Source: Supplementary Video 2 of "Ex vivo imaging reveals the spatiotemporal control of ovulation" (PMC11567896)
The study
The authors isolate antral follicles (300–500 µm across at dissection) from ovaries of 23–28-day-old mice, culture them on a membrane, trigger ovulation in the dish with hCG (an LH analogue) in medium that also contains FSH and EGF, and film them live to study how ovulation works.

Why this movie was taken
It is a higher-resolution view of one follicle, used to look for dividing cells. No drug treatment is mentioned. The transgenic follicle expresses a cell-membrane marker (Myr–TdTomato, green) and a chromosome marker (H2B–GFP, magenta). Yellow rings are annotations added by the authors around cells they identified as dividing. Single panel, fluorescence microscopy; the left part of the follicle lies outside the field. The printed clock runs from 02:40 to 16:00, read as hours:minutes and probably counted from hCG addition (not stated for this movie). About 41 distinct images suggest roughly 20 min between them; some frames are repeats. Scale bar 100 µm.

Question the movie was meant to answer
Do cells in the follicle divide during the filmed period, and if so how often, when and where?

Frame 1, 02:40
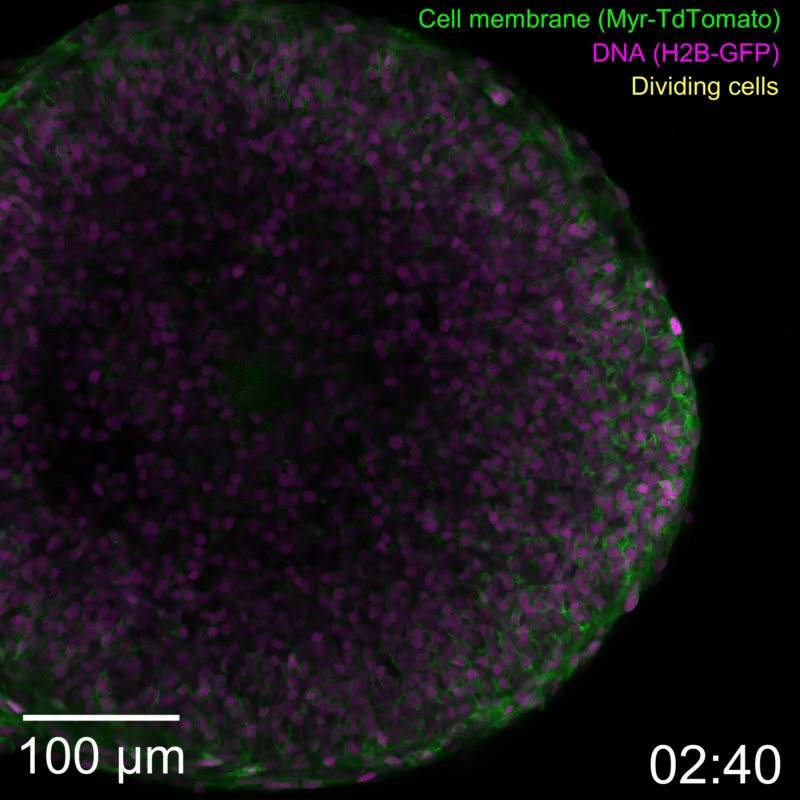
This antral follicle is a ball of somatic cells built to nurse and then release one oocyte. Flattened theca cells and matrix wrap the outside, many layers of mural granulosa cells line the wall, and cumulus cells surround the oocyte beside a fluid-filled antrum. FSH normally drives granulosa proliferation. In other work, the LH surge acts through mural granulosa cells, which release EGF-like ligands; the oocyte resumes meiosis, the cumulus expands, and granulosa cells leave the cell cycle to luteinise. Here hCG stands in for LH while FSH and EGF remain in the medium, so the movie asks whether any somatic cells still divide as the follicle swells toward rupture.

At 02:40 the follicle is intact, about 500 µm tall, with elongated nuclei in the thin outer shell and densely packed rounder granulosa nuclei inside. Nearly all carry smooth, interphase-like H2B–GFP, and no cell is ringed as dividing. One very bright, compact nucleus in the outer shell could be condensed for mitosis, dying, or simply expressing more reporter. The dim centre partly reflects light lost in deep tissue, so the antrum cannot be outlined confidently; the faint membrane-marker haze there may be the oocyte, out of focus.

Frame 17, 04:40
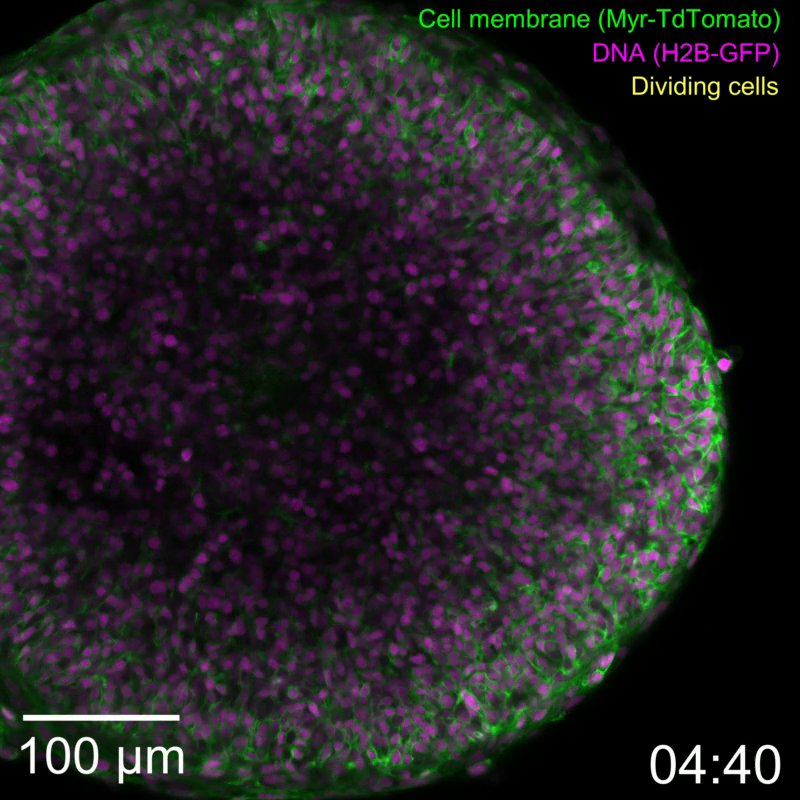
The follicle wall is moving outward while almost all of its cells stay in interphase, which fits an early expansion phase. The far wall has advanced about 15–20 µm, mostly by 04:20, and the lower edge has moved slightly outward too. With the left side out of field, some of this could be drift. In this study, expansion was attributed to hyaluronan secretion, which draws in water; these markers cannot show that.

At 04:20 the authors ring a cell inside the thin outer shell whose chromatin forms a narrow metaphase-like plate. By 04:40 two smaller nuclei lie in its place, so this cell completes division within about 20 min. Its position outside the granulosa layer makes it a theca or surrounding stromal cell rather than a granulosa cell. Also at 04:40, one of the interior cells, not ringed, shows a thin chromatin bar about 10 µm long, very probably a second metaphase seen edge-on.

A separate cell with a very bright, compact nucleus clings to the outside of the wall. It is present beside the earlier bright shell nucleus at 03:00 and 03:20, so the two are different cells, and it stays unsplit to 04:40; a dying, shed or strongly expressing cell is likelier than mitosis. Both reporters brighten together, probably from changed focus or tissue depth rather than new expression.

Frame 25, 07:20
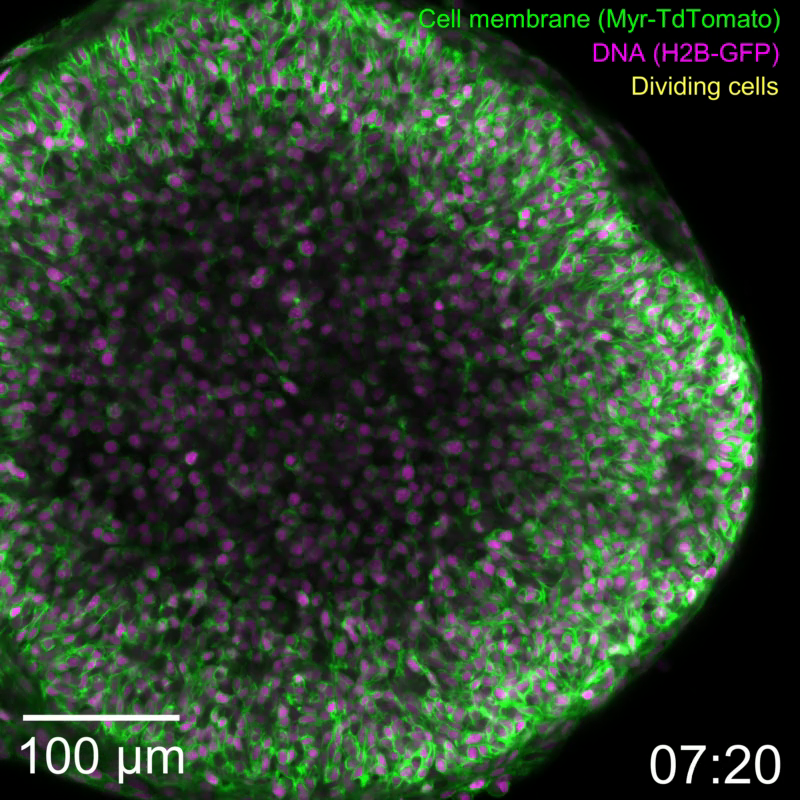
The follicle keeps expanding with very little mitosis, so its growth probably comes from added fluid and matrix rather than new cells. The far wall advances steadily by about another 20 µm, and the authors ring no dividing cell in this interval. One interior cell does divide: it is rounded with patchy, condensed H2B–GFP at 06:40, and its chromatin has separated into two parallel bars by 07:00. Other interior nuclei look mottled, one strikingly so at 07:20, but that alone does not establish mitosis.

Inner cells now look rounder and more separate, while darker gaps open among cells in the far wall. This loosening fits hyaluronan-rich matrix drawing in water and spreading the cells, though a change in focal plane could also expose more gaps. The outer wall remains continuous, with no sign of rupture.

Myr–TdTomato nearly doubles while H2B–GFP rises by only about a fifth, so focus alone does not explain the brightening; reporter accumulation or better light penetration may contribute. The bright nucleus outside the wall flattens against it and is gone after 06:20 without visibly splitting, consistent with loss or movement out of plane. The central haze is no longer distinct, so it remains weak evidence for an oocyte.

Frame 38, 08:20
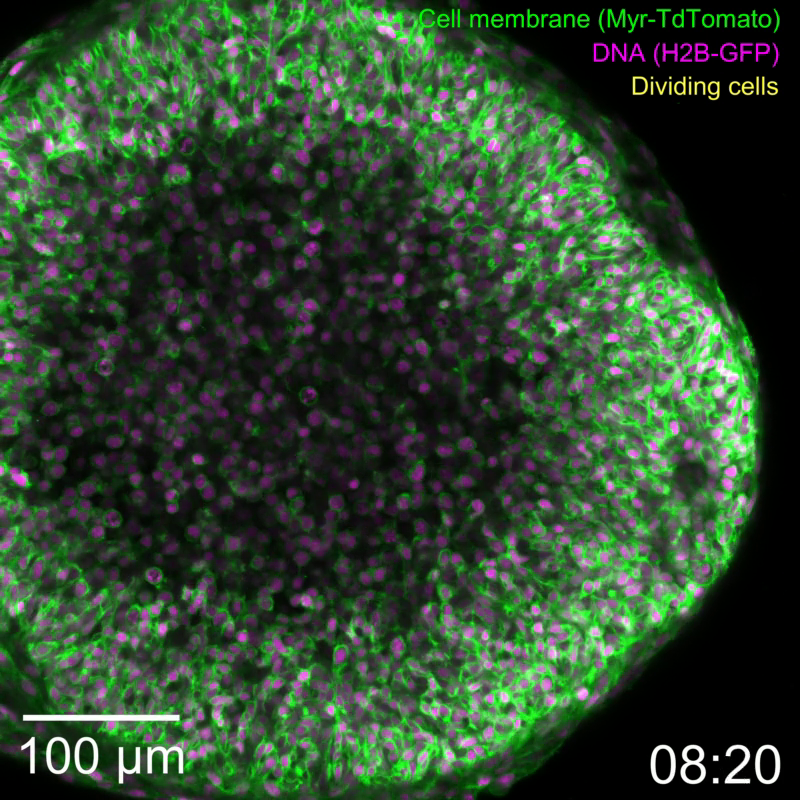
A few follicle cells still complete the cell cycle, even though the population as a whole has largely stopped dividing. At 08:00 the authors ring two cells. One, near the inner margin of the mural layer, carries a single metaphase-like chromatin plate and is probably a mural granulosa cell. The other, among the loosely spaced interior cells, has two short parallel bars, as in early anaphase. It lies within about 50 µm of where the faint central haze, possibly the oocyte, was seen, and in other follicles of this study the oocyte sits among just such loose cells, so this one is probably a cumulus cell. Both cells may have passed the point of commitment to division before hCG signalling could stop them; FSH and EGF in the medium could also sustain them. Neither is ringed at 08:20, again suggesting brief mitoses.

Several interior cells at 08:20 show a crisp, rounded membrane around patchy H2B–GFP. This resembles early mitotic rounding, but they are not ringed, and early cell death could look similar.

The far wall holds its position, so the expansion has paused, at least in this plane. Gaps persist among its cells, while the outer wall stays continuous.

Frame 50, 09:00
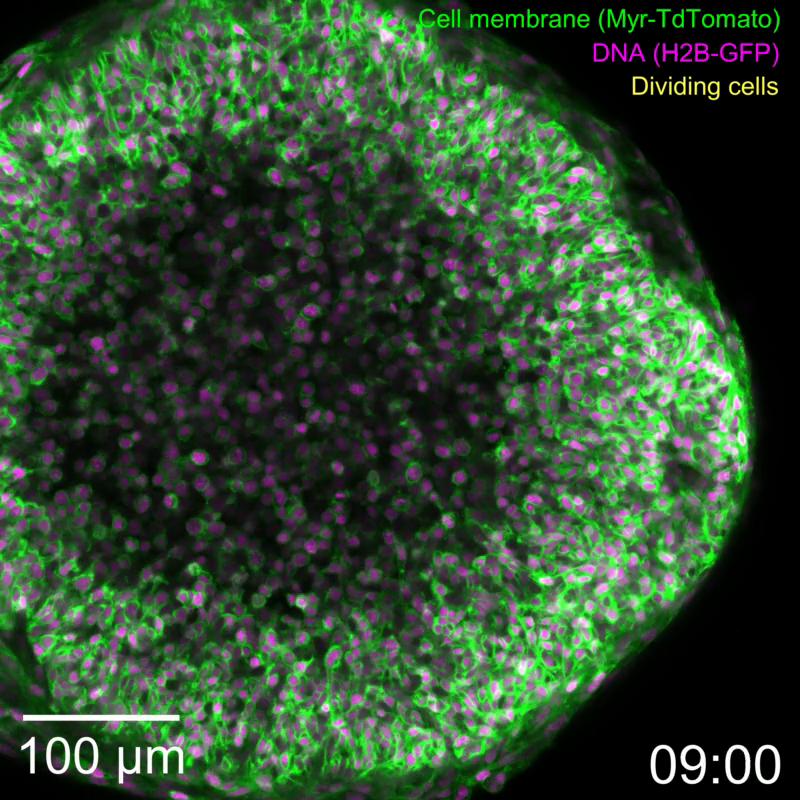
A small cluster of inner cells is still finishing mitosis while the surrounding granulosa population stays in interphase. At 08:40 the authors ring two cells, both among the loosely spaced interior cells. The upper one was rounded with patchy H2B–GFP at 08:20; its chromatin is now two parallel bars with the membrane pinching between them, and by 09:00 two small daughter nuclei lie in the joined cell bodies. So it went from condensed chromatin to near-complete division in about 40 min. The lower one shows a plate across a rounded cell, and a narrow bar persists there at 09:00, as if its chromosomes have just separated. The other patchy rounded cells are not seen to split.

By 09:00 there are no rings, yet another inner cell, rounded and mottled at 08:40, shows two facing chromatin bars, so the rings do not mark every division. With so few among so many nuclei, proliferation adds little to follicle volume. The interior dividers are probably cumulus cells, though late-exiting granulosa cells remain possible.

By 09:00 the far wall sits about 3 µm further inward and the lower flank has drawn in by roughly 10 µm, which could be the start of contraction, a slight relaxation or drift. The shell remains continuous, with no sign of rupture.

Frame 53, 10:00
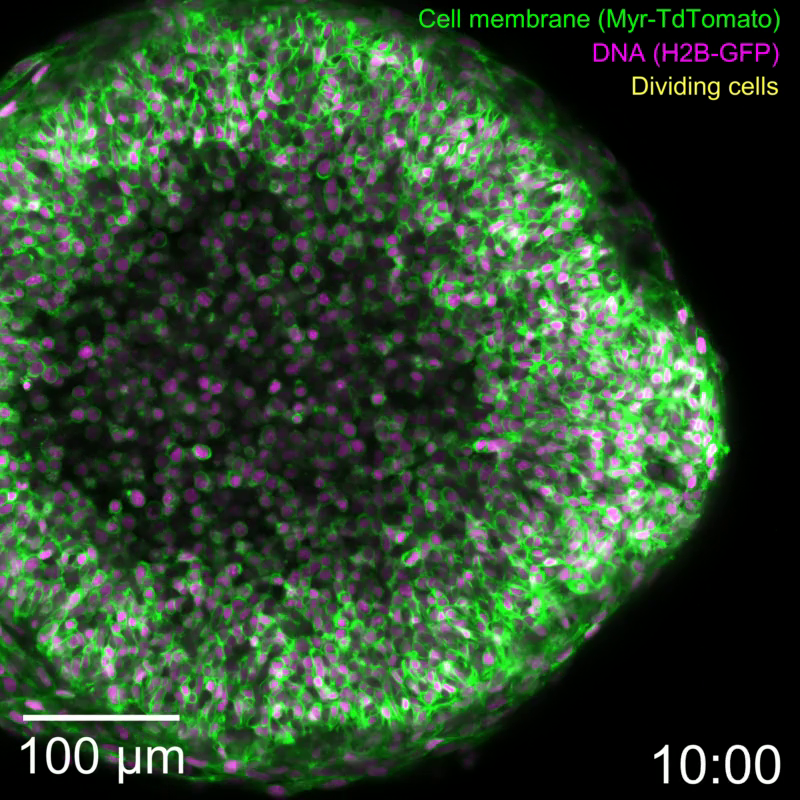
The follicle appears to be shifting from expansion to contraction. The far wall moves inward at each step, about 15 µm over the hour, while the upper and lower edges also draw in, enough to bring both into the field. Sideways drift would not bring opposite edges together, so the small retreat at 09:00 was probably the start of this change. The outer shell looks thicker along the lower flank, the mural layer's inner margin closes in, and the far end becomes more tapered. In this study, contraction after expansion was attributed to smooth muscle in the theca externa, which could raise pressure on the contents. These reporters cannot identify muscle, and a shift to a narrower optical section could also contribute.

No dividing cell is ringed, but mitosis has not clearly stopped: one interior cell has a thin chromatin bar like a metaphase plate at 09:20, and another is rounded with condensed, patchy chromatin at 10:00. Neither is followed through to two daughters. A close pair of bright nuclei near the inner mural margin from 09:40 shows no mitotic figure beforehand, so they are probably neighbours. The wall remains continuous; a tiny membrane projection at the far end is no evidence of rupture.

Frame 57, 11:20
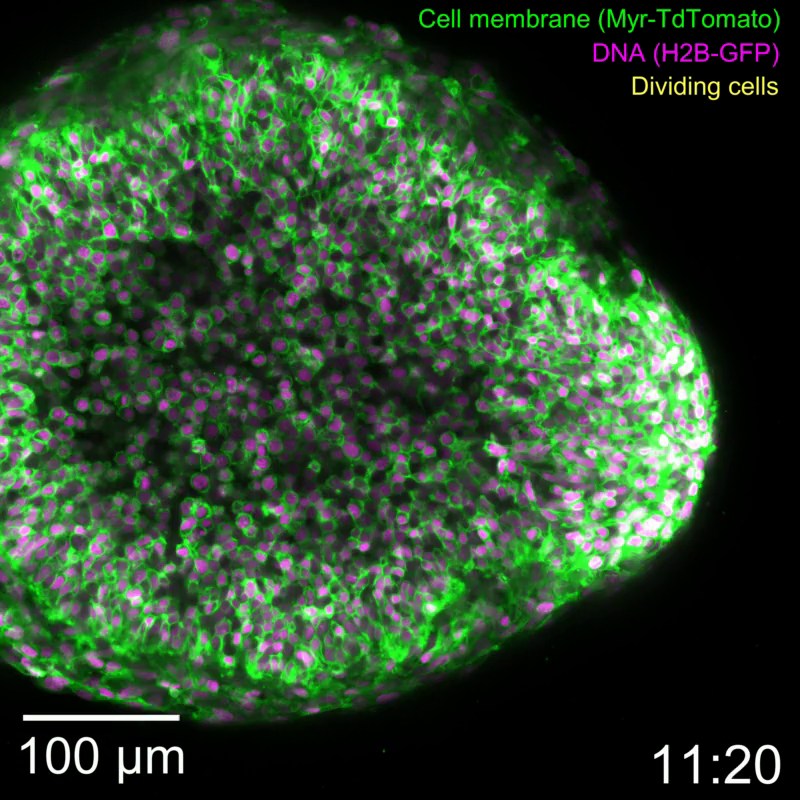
The follicle is contracting mainly around its waist, squeezing the contents and leaving the far end as a distinct dome. The lower surface draws in steadily by about 45 µm, while the far end retreats only about 8–12 µm, until 10:40, and then turns: by 11:20 it has moved back outward by about 3–8 µm, most on its upper shoulder. The flanks beside the dome flatten and the lower one becomes slightly concave, which uniform shrinkage would not produce.

The shell thickens on both flanks and a wedge of elongated cells now separates the lower granulosa layer from the surface, whereas at the dome granulosa cells lie almost at the edge. This fits theca externa muscle shortening around the sides while a thinner wall yields; the dome could be the future rupture site, but that is a guess. The interior cells are packed more closely and the dark spaces shrink, as expected if the cavity is compressed, though a shifted section could contribute.

No dividing cell is ringed, yet interior cells still enter mitosis during the squeeze: one is rounded with condensed chromatin at 11:00 and has a tight metaphase-like plate at 11:20, when a second rounded cell nearby also carries a plate. The bright pair at the inner mural margin persists without rounding up, so it is probably just neighbours. The wall remains continuous.

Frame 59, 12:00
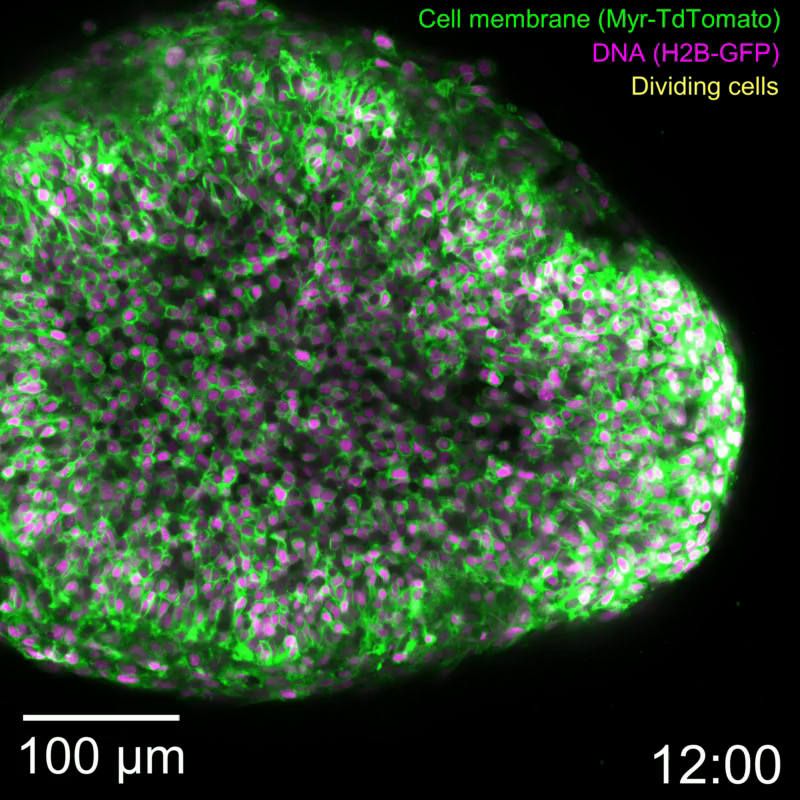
The follicle's far dome is bulging outward while its sides keep contracting, as if the squeezed contents are being pushed toward the end that yields most. The dome wall advances about 20 µm, in two similar steps, carrying the slight outward turn seen by 11:20 well past its earlier retreat. The lower surface draws in a further 15 µm or so, mostly by 11:40. Simple drift is unlikely: the bright nuclei at the inner mural margin, if they are the same cells, hardly move while the wall pulls away from them.

At the dome, nuclei now line up in a thin row along the edge, and the granulosa cells behind them spread apart, consistent with stretching. Deeper in, former dark spaces fill with packed cells. This modestly strengthens the guess that the dome is the future rupture site, although a shifted section could contribute.

The wall remains continuous. No cell is ringed; one rounded cell at the inner edge of the mural layer holds a clear chromatin plate at 11:40, so a division or two still proceeds. That is far too few to make the bulge, which probably reflects redistribution of cells and fluid rather than proliferation.

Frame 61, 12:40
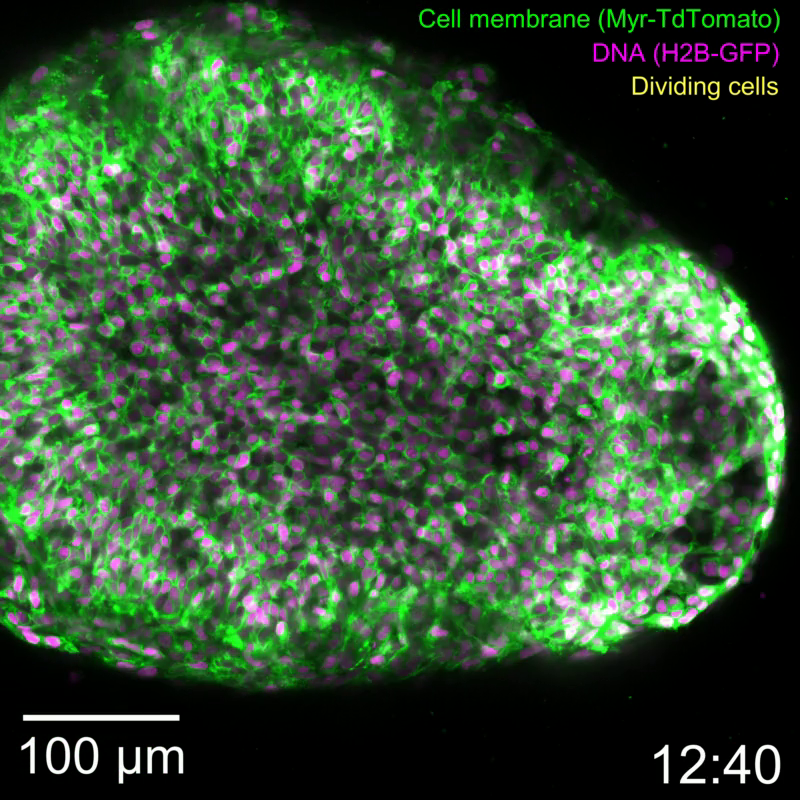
The follicle's dome wall is thinning and parting from the cells beneath it as the bulge grows, much as a weakened wall would under internal pressure. The dome advances about 25 µm in two similar steps, while the lower surface draws in by under 10 µm. Small gaps open among the granulosa cells just behind the wall at 12:20; by 12:40 they have widened into larger pockets crossed by stretched cells. The wall over them is reduced to one or two layers of flattened cells.

These pockets probably hold fluid or hyaluronan-rich matrix pushed toward the dome, with loss of cell contacts and matrix-degrading enzymes perhaps helping. Dim nuclei inside show that they are not empty, and a shifted section could exaggerate them. The thinning strengthens the case for the dome as the future rupture site.

The wall stays continuous in this plane. A few faint nucleus-like bodies lie just outside it, possibly shed cells, but they do not establish rupture. No dividing cell is ringed.

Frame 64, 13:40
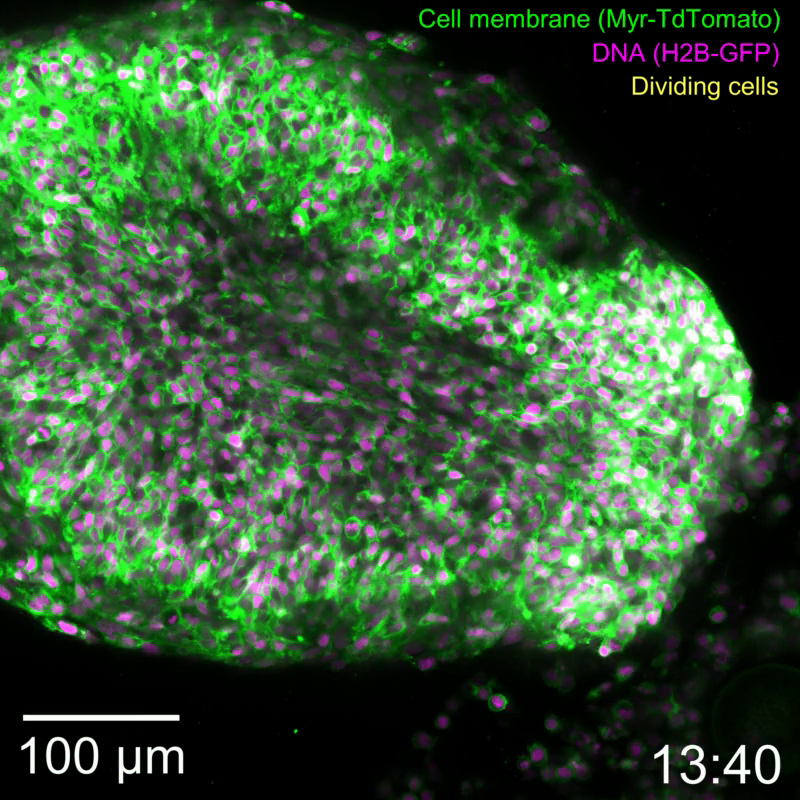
The follicle has ruptured at its dome, and both loosened cells and the egg are out: the site guessed earlier as the exit is now open. At 13:00 the pockets have merged into large spaces holding rounded cells, the dome bulges beyond the field, and the lower wall is drawn into a thin tapering strand. Several whole cells already lie outside it, so the wall has probably opened somewhere by then. By 13:20 that wall is gone, many rounded single cells are scattered outside, and the exposed granulosa edge has recoiled, as expected when internal pressure drops. The intact upper part of the dome ends abruptly beside the gap.

Among the escaped cells, and partly out of field, lies a large smooth sphere with a faint Myr–TdTomato rim. At 13:20 it contains a single compact H2B–GFP bar about 12 µm long and 5 µm wide, with no rounded nucleus. Its size and this bar make it almost certainly the oocyte, with its chromosomes gathered on a meiotic plate; eggs are normally released at metaphase II (PMC10411198), though one plane cannot tell which division this is. The bar is out of plane at 13:40. The scattered cells are probably cumulus with some detached granulosa cells.

Interior cells elongate toward the opening, suggesting flow or continued squeezing. No dividing somatic cell is ringed. One brilliant compact nucleus near the dome's lower edge stays unsplit from 13:20 to 13:40, so it is more likely dying than dividing.

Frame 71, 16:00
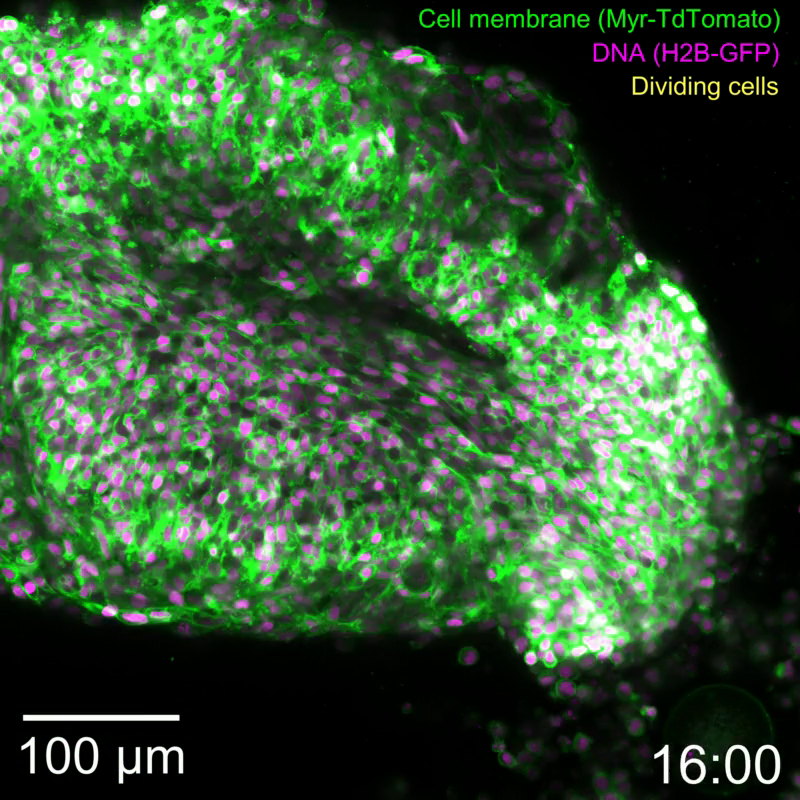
The emptied follicle is tightening and reorganising after rupture, in the direction of a corpus luteum, though no frame here shows luteal differentiation. The lower surface draws in by about another 20 µm, and the antrum seems to have collapsed to a dark slit beneath the upper mural layer, distinct from about 14:20 onward. Interior cells form aligned, elongated streams running toward the dome. Granulosa cells fill out the exposed edge into a rounded lip, probably pushed there by continued contraction, so the opening is partly plugged. In other work, mural granulosa cells stay behind because hCG stiffens their layer through focal adhesions (PMC11434234), which would fit their cohesion here.

The released oocyte drifts further into view. It is about 70 µm wide, with a faint Myr–TdTomato rim and loose cells around it, probably dispersing cumulus.

The brilliant nucleus at the lip remains there, compact and unsplit, until at least 14:40, which favours a dying or strongly expressing cell over mitosis. No dividing cell is ringed. One or two interior cells have condensed or patchy chromatin, at 14:00 and 14:40, but none is seen to separate into daughters, so division after rupture stays unproven. Mitoses were few throughout, and proliferation is unlikely to have driven expansion or release.

